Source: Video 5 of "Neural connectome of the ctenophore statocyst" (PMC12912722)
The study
The authors reconstruct the cells and synapses of the aboral organ, a gravity sensor, of the comb jelly Mnemiopsis leidyi by volume electron microscopy, and film its balancer cilia in live animals to ask whether their activity is coordinated.

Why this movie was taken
It is one of several clips of spontaneous ciliary activity in different viewing planes. A live 5-day-old cydippid larva, unlabelled, is gently held under a coverslip on a vertical stage, aboral organ up, and imaged by DIC with 850 nm strobe light. Left panel: sagittal-plane view. A dome of cilia encloses the statolith, a cluster of lithocytes supported by bundles of long balancer cilia; arrowheads mark the two balancers analysed. Right panel: kymograph of the left and right balancers, time running downward (arrow, 2 s); per the caption, a white line marks the current time. Recorded at 100 frames per second, played at 30 (0.3×); no clock is printed and the exact real duration is uncertain. Scale bar 50 µm.

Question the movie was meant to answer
How do the balancer cilia on the two sides behave over time, and how does their timing compare?

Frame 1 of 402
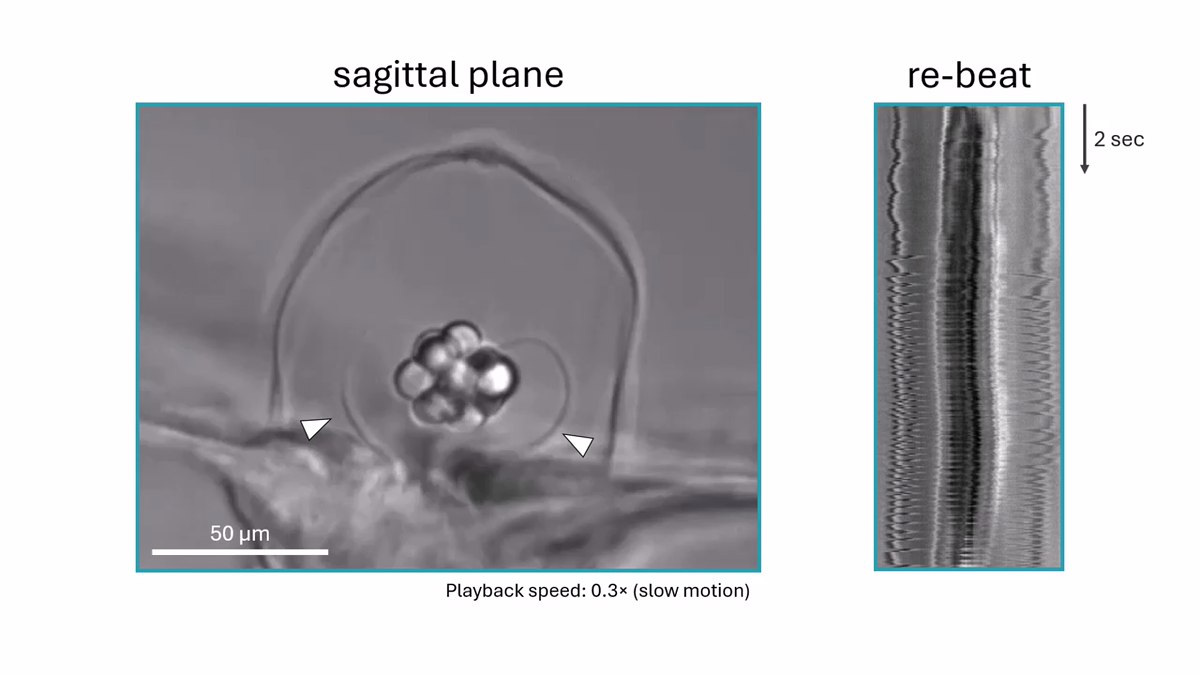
The statocyst is the larva's gravity sensor. Dome cilia enclose a chamber in which lithocytes, dense cells clumped into a statolith, ride on long motile balancer cilia rising from the aboral epithelium. Work on ctenophores shows four balancers, one per body quadrant, each pacing a pair of comb rows through ciliated grooves. When the animal tilts, the statolith loads the balancers unequally, and their beat frequencies change, so the comb rows steer the body. The balancers therefore act as both mechanosensors and pacemakers. With the animal held aboral end up, no imposed tilt should drive them, so this clip tests whether spontaneous activity on the two sides is independent or coordinated, perhaps by the nerve net beneath.

Here the statolith, about eight visible lithocytes, sits centrally above the epithelial floor inside an intact dome. Both marked balancers bow outward, the clearer one arching from the floor to the upper flank of the lithocyte cluster. A single frame cannot show beating, but the kymograph already displays the whole record: both balancers begin with weak, irregular deflections, then switch at nearly the same time to larger, regular oscillations. The label "re-beat" suggests that we start in the quiet phase, before rhythmic beating resumes.

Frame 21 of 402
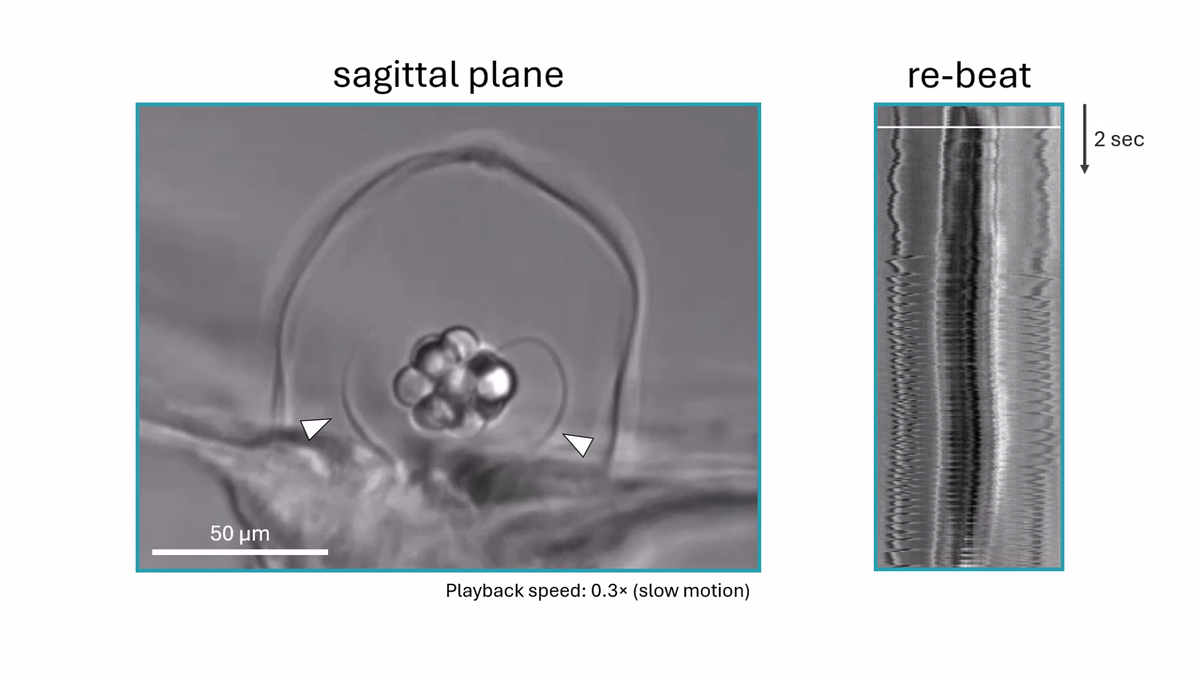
The balancers are still in their quiet phase, holding up the statolith without a regular beat. Both keep nearly the same outward bow, and neither makes a full stroke. The kymograph up to the time line agrees, showing only slow, low-amplitude wobble on both sides, so fast beats are unlikely to have been missed between frames.

The one visible change is small: the lithocyte cluster settles by about a micrometre toward the epithelial floor while the dome stays put, and the clearer balancer draws very slightly inward. The lithocytes keep their arrangement, so the statolith moves as one mass. Probably the balancers, acting as compliant springs, are yielding a little under its weight or shifting with weak residual ciliary activity; a slight tilt of the cluster is also possible. Because the cluster bears on balancers on both sides, mechanical coupling through it must be weighed alongside neural control when their timing is compared.

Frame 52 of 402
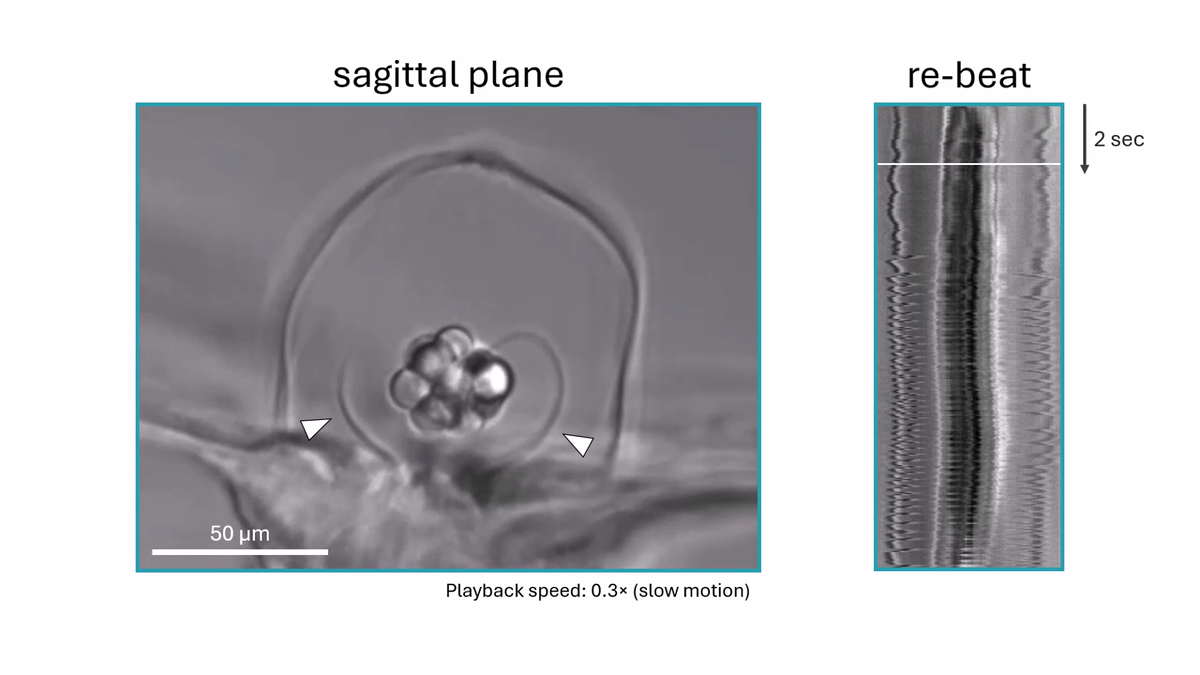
The balancers remain quiescent in the sense that neither makes a stroke, but they are not motionless. The clearer one bends slowly: its lower shaft moves in by about 3 µm over several frames, relaxes outward, then moves in again and is partly back out by the end. The fainter one wavers by 1 µm or less and finishes slightly farther out. The lithocyte cluster drifts only about 0.7 µm toward the fainter balancer, while the epithelial floor stays put.

Because the clearer shaft moves several times farther than the statolith, and back and forth, simple carriage by the mass cannot explain it. The bundle itself is probably bending through weak axonemal activity or chamber flow; the frames cannot separate these. The slight settling seen earlier has not continued, so it was probably part of the same wobble rather than a progressive sag under load.

The two sides do not wobble by equal amounts, so in the quiet state each bundle seems to waver largely on its own. The more informative test of coordination will be the timing of beat onset.

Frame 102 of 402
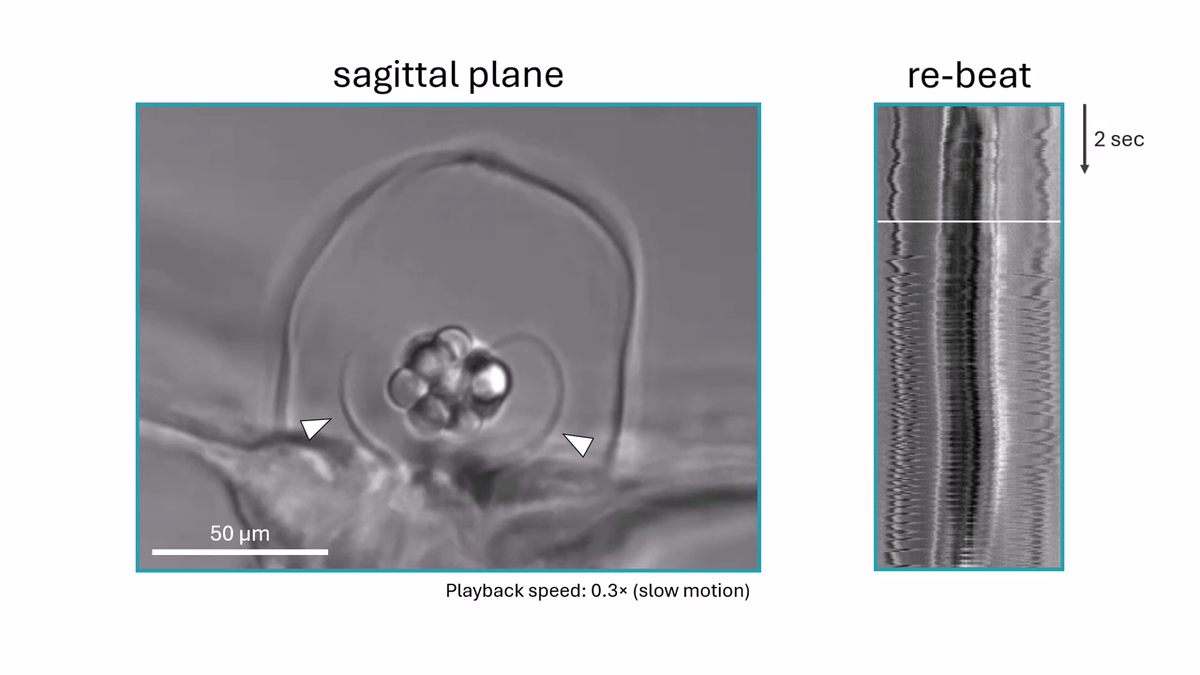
The balancers stay in their quiet phase, still supporting the statolith in an outward bow with no stroke on either side. Both shafts keep wavering slowly: the fainter one bows out by about 2 µm, comes back, bows out again and returns, while the clearer one makes a slow inward excursion of about 3 µm and relaxes. These excursions last tens of frames and do not mirror each other consistently. The lithocyte cluster shifts sideways by less than 0.5 µm, so it is not dragging the shafts; its lower lithocytes look slightly different, so it may be rocking on its supports.

The quiet state is therefore sustained, probably because the axonemes are held in low activity rather than pausing briefly between strokes. Whether neural input or intrinsic ciliary control holds them there cannot be seen.

In the kymograph just below the line, the fainter balancer makes its first large deflections slightly before the clearer one, so onset is close but apparently not simultaneous. That lag would fit one side leading, or a shared signal reaching two balancers of differing readiness.

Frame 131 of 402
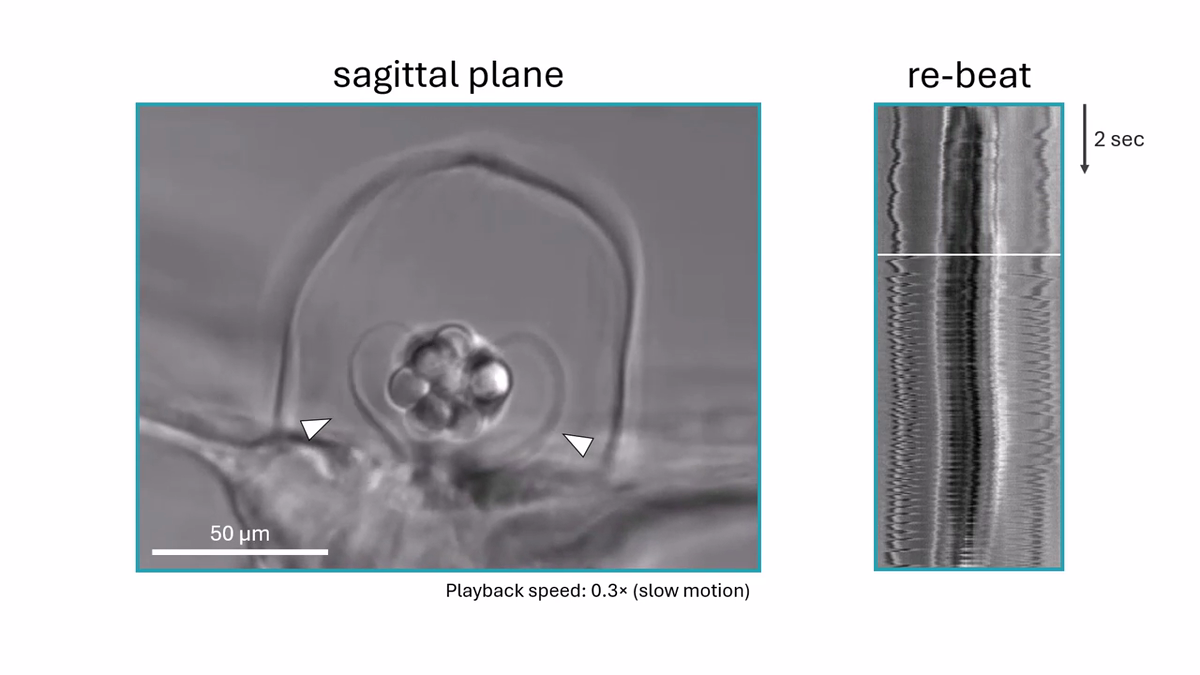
The balancer called fainter in earlier notes breaks quiescence abruptly: between two successive frames its lower shaft snaps about 7 µm inward, toward the base of the statolith, with a smaller inward shift higher up the arch. This is the inward half of a first stroke, much faster than any earlier wobble, so it must be driven by active axonemal bending; the return is not yet seen. Through the preceding interval its distal half gradually came into view as an arch reaching the upper lithocytes, probably because the bundle swung into the focal plane.

The opposite balancer is still quiet. Its lower shaft creeps in by about 2.5 µm over several frames and moves partly back, and its outline looks broader and partly doubled, probably because its cilia splay or leave focus. This is the same slow wavering as before, not a stroke.

The lithocyte cluster shifts by only about 0.6 µm and toward the opposite side over the whole interval, so passive dragging by the statolith cannot explain the snap. The onset therefore belongs to one side first. Whether a shared neural signal triggered it, with the other side still to follow, remains open.

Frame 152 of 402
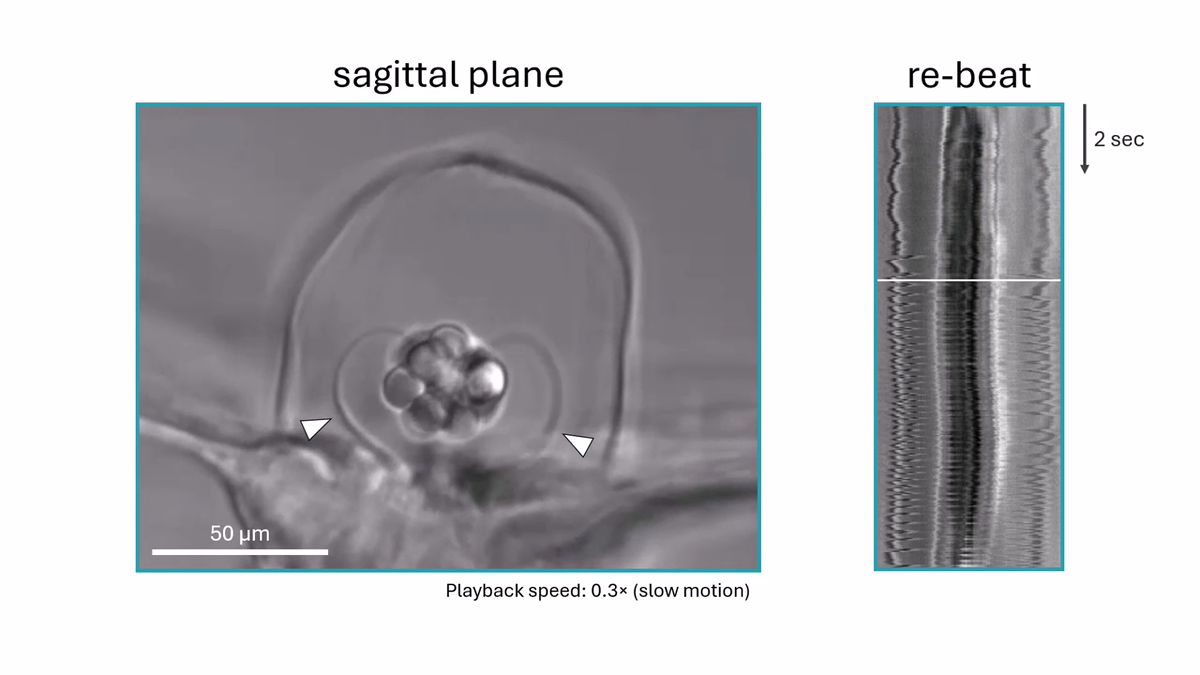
Both balancers have now made full strokes, and the second side's first one comes together with the leader's second. The leader, as the side that moved first can be called, springs back outward within about four frames of its initial snap, rests bowed for about ten frames, then strokes again. In the same frame, about 16 frames after the leader's first stroke, the opposite balancer curls its lower shaft sharply in beneath the statolith. Both shafts swing back out over the next few frames, the second one to a wider bow than it had before its stroke.

The two shafts move inward from opposite sides at once, so sideways carriage by the lithocyte mass cannot account for it; both bundles must be bending actively. The cluster itself shifts about 1.3 µm toward the leader over the interval.

One side therefore starts alone, but recruitment of the other falls on the very next stroke. That fits strain from the leader's stroke passing through the statolith to trigger its partner, or a shared neural signal that reaches an excitable leader first and then drives both. A chance coincidence cannot be excluded from one event. Whether later strokes stay together is the next test.

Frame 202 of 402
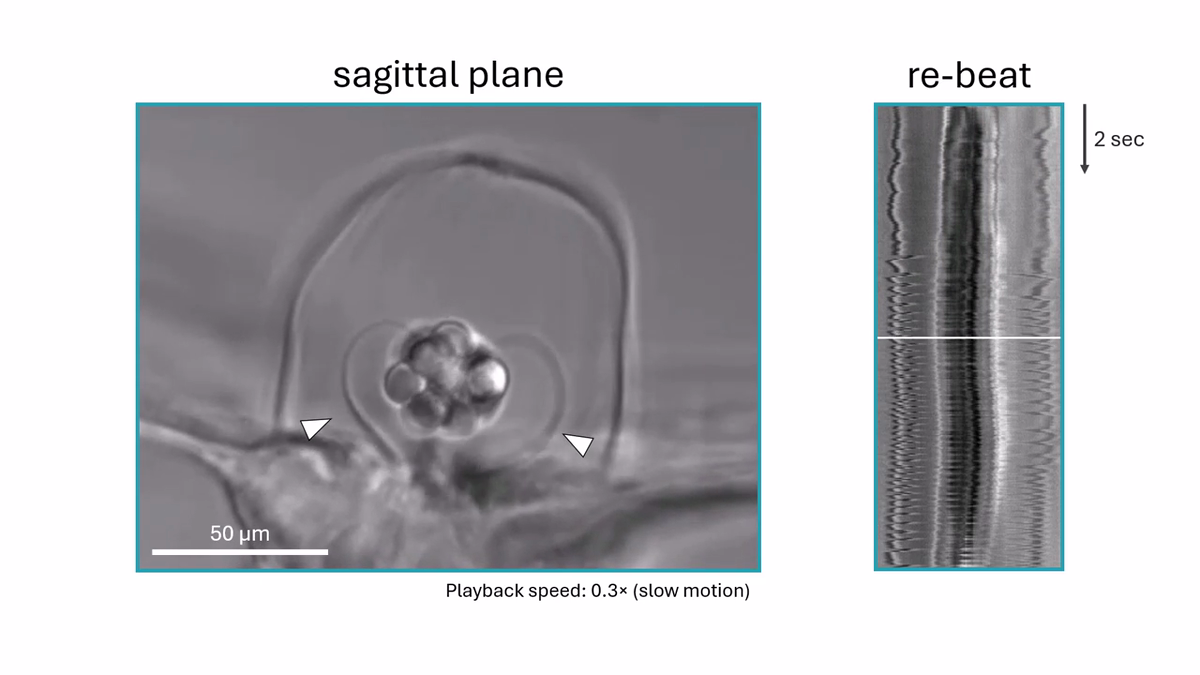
Both sides of the statocyst have now settled into rhythmic beating, but the second balancer takes longer to do so. The leader strokes every 7–9 frames throughout. Its partner waits 18 frames for its second stroke and about 11 for its third, then speeds up to the same interval of 7–8 frames. In each stroke the lower shaft curls in by about 6–9 µm beneath the statolith and springs back out, with smaller movement higher up the arch.

The order of strokes also changes. The second balancer's second stroke comes 2–3 frames after the leader's, but its next four each come 2–3 frames before one of the leader's, roughly a third of a cycle ahead. Starting first therefore does not mean leading every stroke, and the two sides are not in step here although their rates have come to match. That fits a common drive setting the rate while each bundle times its own stroke; similar intrinsic rates would look the same.

The lithocyte cluster now bobs upward by a few tenths of a micrometre on inward strokes and is about 0.7 µm higher at the end. The shafts move more than ten times as far as each bob, so the statolith is being nudged by active cilia rather than dragging passive ones.

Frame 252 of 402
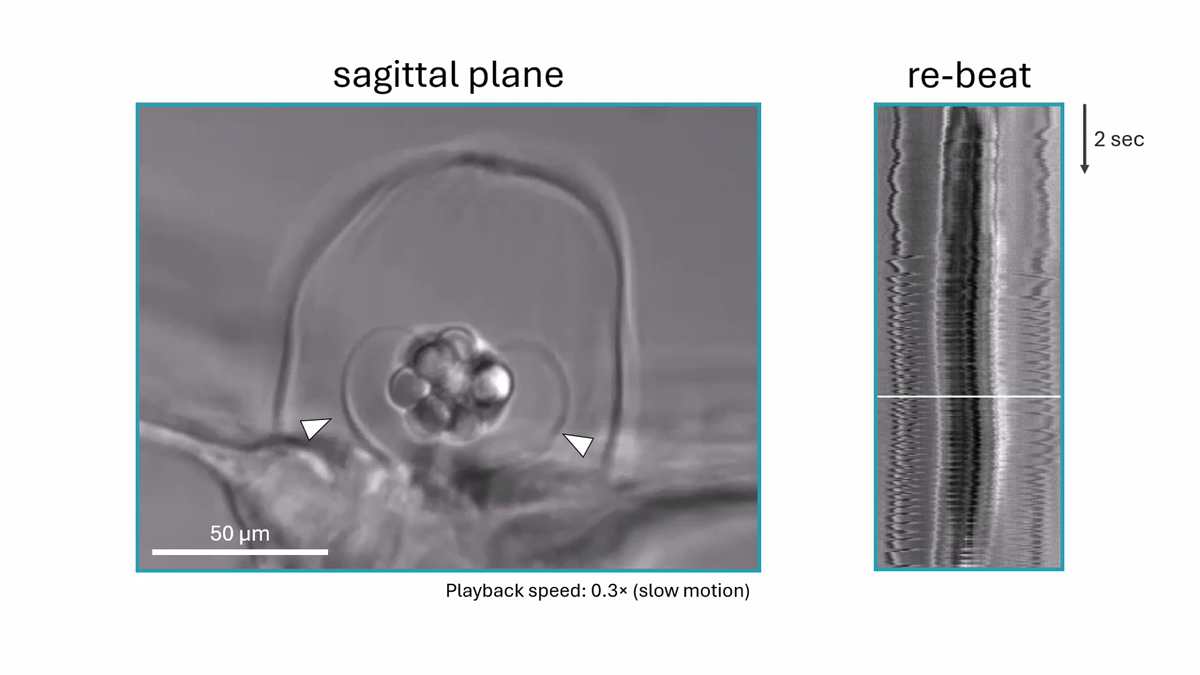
The two balancers keep beating without a pause, but their rates now separate. The leader speeds up from a stroke about every 7 frames to one every 5, making about nine strokes, while the second balancer slows slightly, to one every 7–10 frames, making about six. Matching rates were therefore temporary, and each balancer can change its own pace.

Timing is not independent, however. Five of the second balancer's six strokes fall within about a frame of one of the leader's, including two together early in the interval. As the leader pulls ahead, some of its strokes simply have no partner. This fits a slower oscillator being nudged onto the nearest stroke of a faster one, through the shared statolith or a shared neural input.

Over the same interval the lithocyte cluster drifts about 1 µm toward the second balancer and settles by about 1.5 µm. The drift is slow and spans many beats, probably reflecting a changing net force from the two sides, though chamber flow could contribute. The side the mass moves toward is the side that slows, and the side it leaves speeds up. Load could be setting the rates, or the unequal rates could be moving the mass; one interval cannot tell which.

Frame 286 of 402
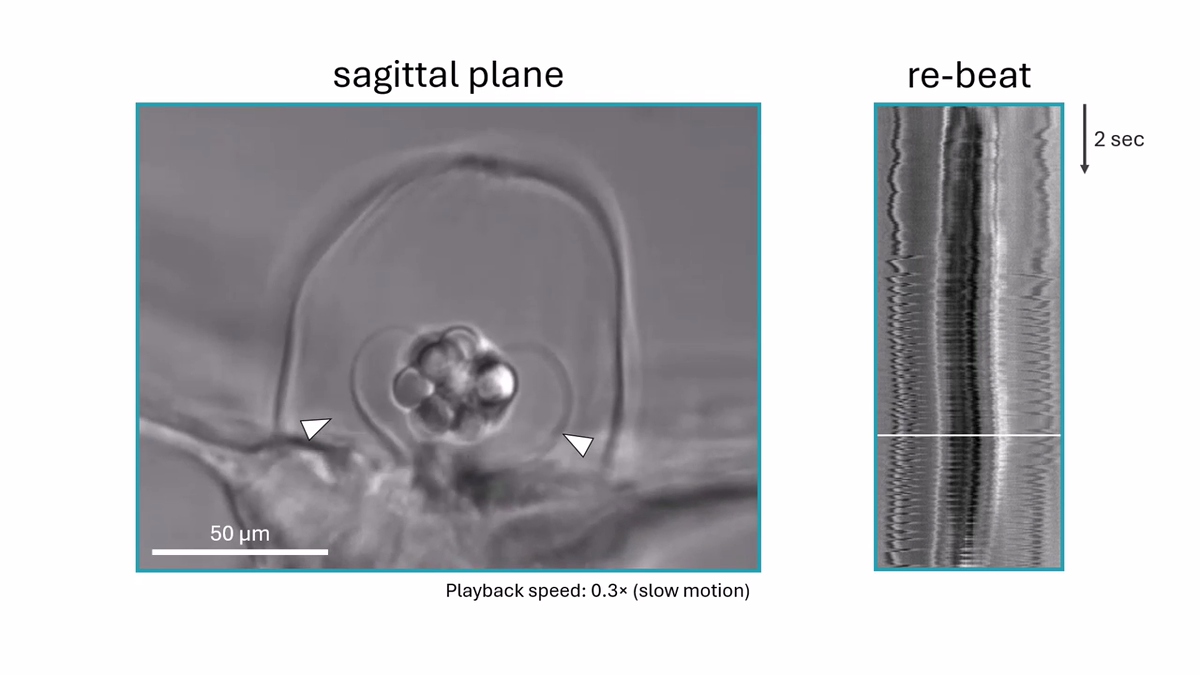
The balancers are now beating at markedly different rates. The leader strokes every 5–6 frames without a break, seven times in the interval, while the second balancer strokes only about three times, with gaps of about 9 and then 16 frames. Between strokes the second balancer lies in a wide outward bow that slowly widens further, and when it does stroke its lower shaft curls in less than before, by about 4–6 µm against the leader's 7–8 µm or more.

Each of its strokes still falls within about a frame of one of the leader's, so both shafts are drawn in together while the leader's other strokes go unanswered. At the end the leader is curled in toward the statolith base and its partner is at its widest, one of these unpartnered strokes. Opposite positions therefore do not mean antiphase here; they arise because one side skips strokes that the other makes.

The lithocyte cluster meanwhile moves about 1 µm farther toward the second balancer, continuing the earlier drift. The slow side remains the one the mass is approaching, strengthening the link between statolith position and rate. Load on the bundle could slow and weaken its strokes, or a weakly beating bundle could let the mass lean onto it.

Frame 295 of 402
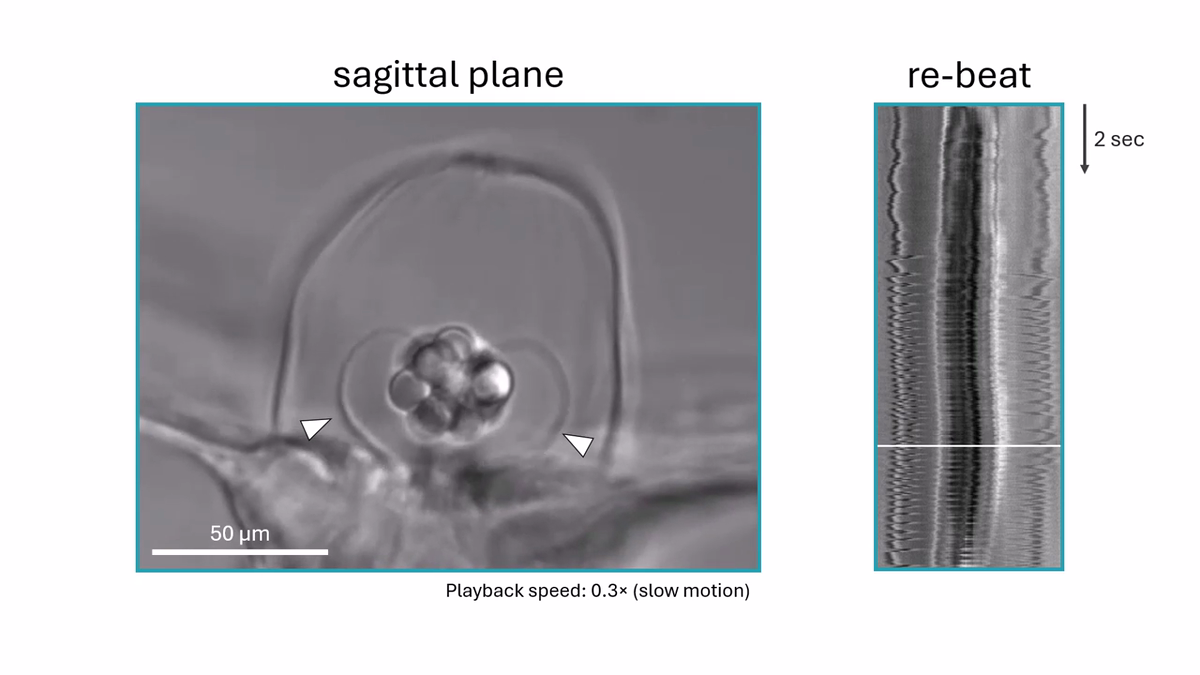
The leader completes nearly two cycles here while the second balancer makes one stroke. The leader's lower shaft, found curled toward the statolith base in the previous note, swings back out, curls in again a few frames later and reopens. The second balancer stays at its widest through the first of these movements, then curls in together with the leader's next stroke, in the same frame, and both shafts swing out again to end wide.

An inward movement from opposite sides at once cannot come from sideways carriage by one mass, so active axonemal bending drives both. The pattern is the same as before: the slower side skips one of the leader's strokes and joins the next, which keeps their strokes aligned although their rates differ about twofold.

The lithocyte cluster shifts about 1 µm back toward the leader over this short stretch, so part of its earlier displacement was transient rather than steady drift. The shafts move several times as far, so the mass is being rocked by the strokes rather than carrying them. That small rocking keeps mechanical coupling through the statolith a plausible way for one balancer to influence when the other strokes; a shared neural input could align them too.

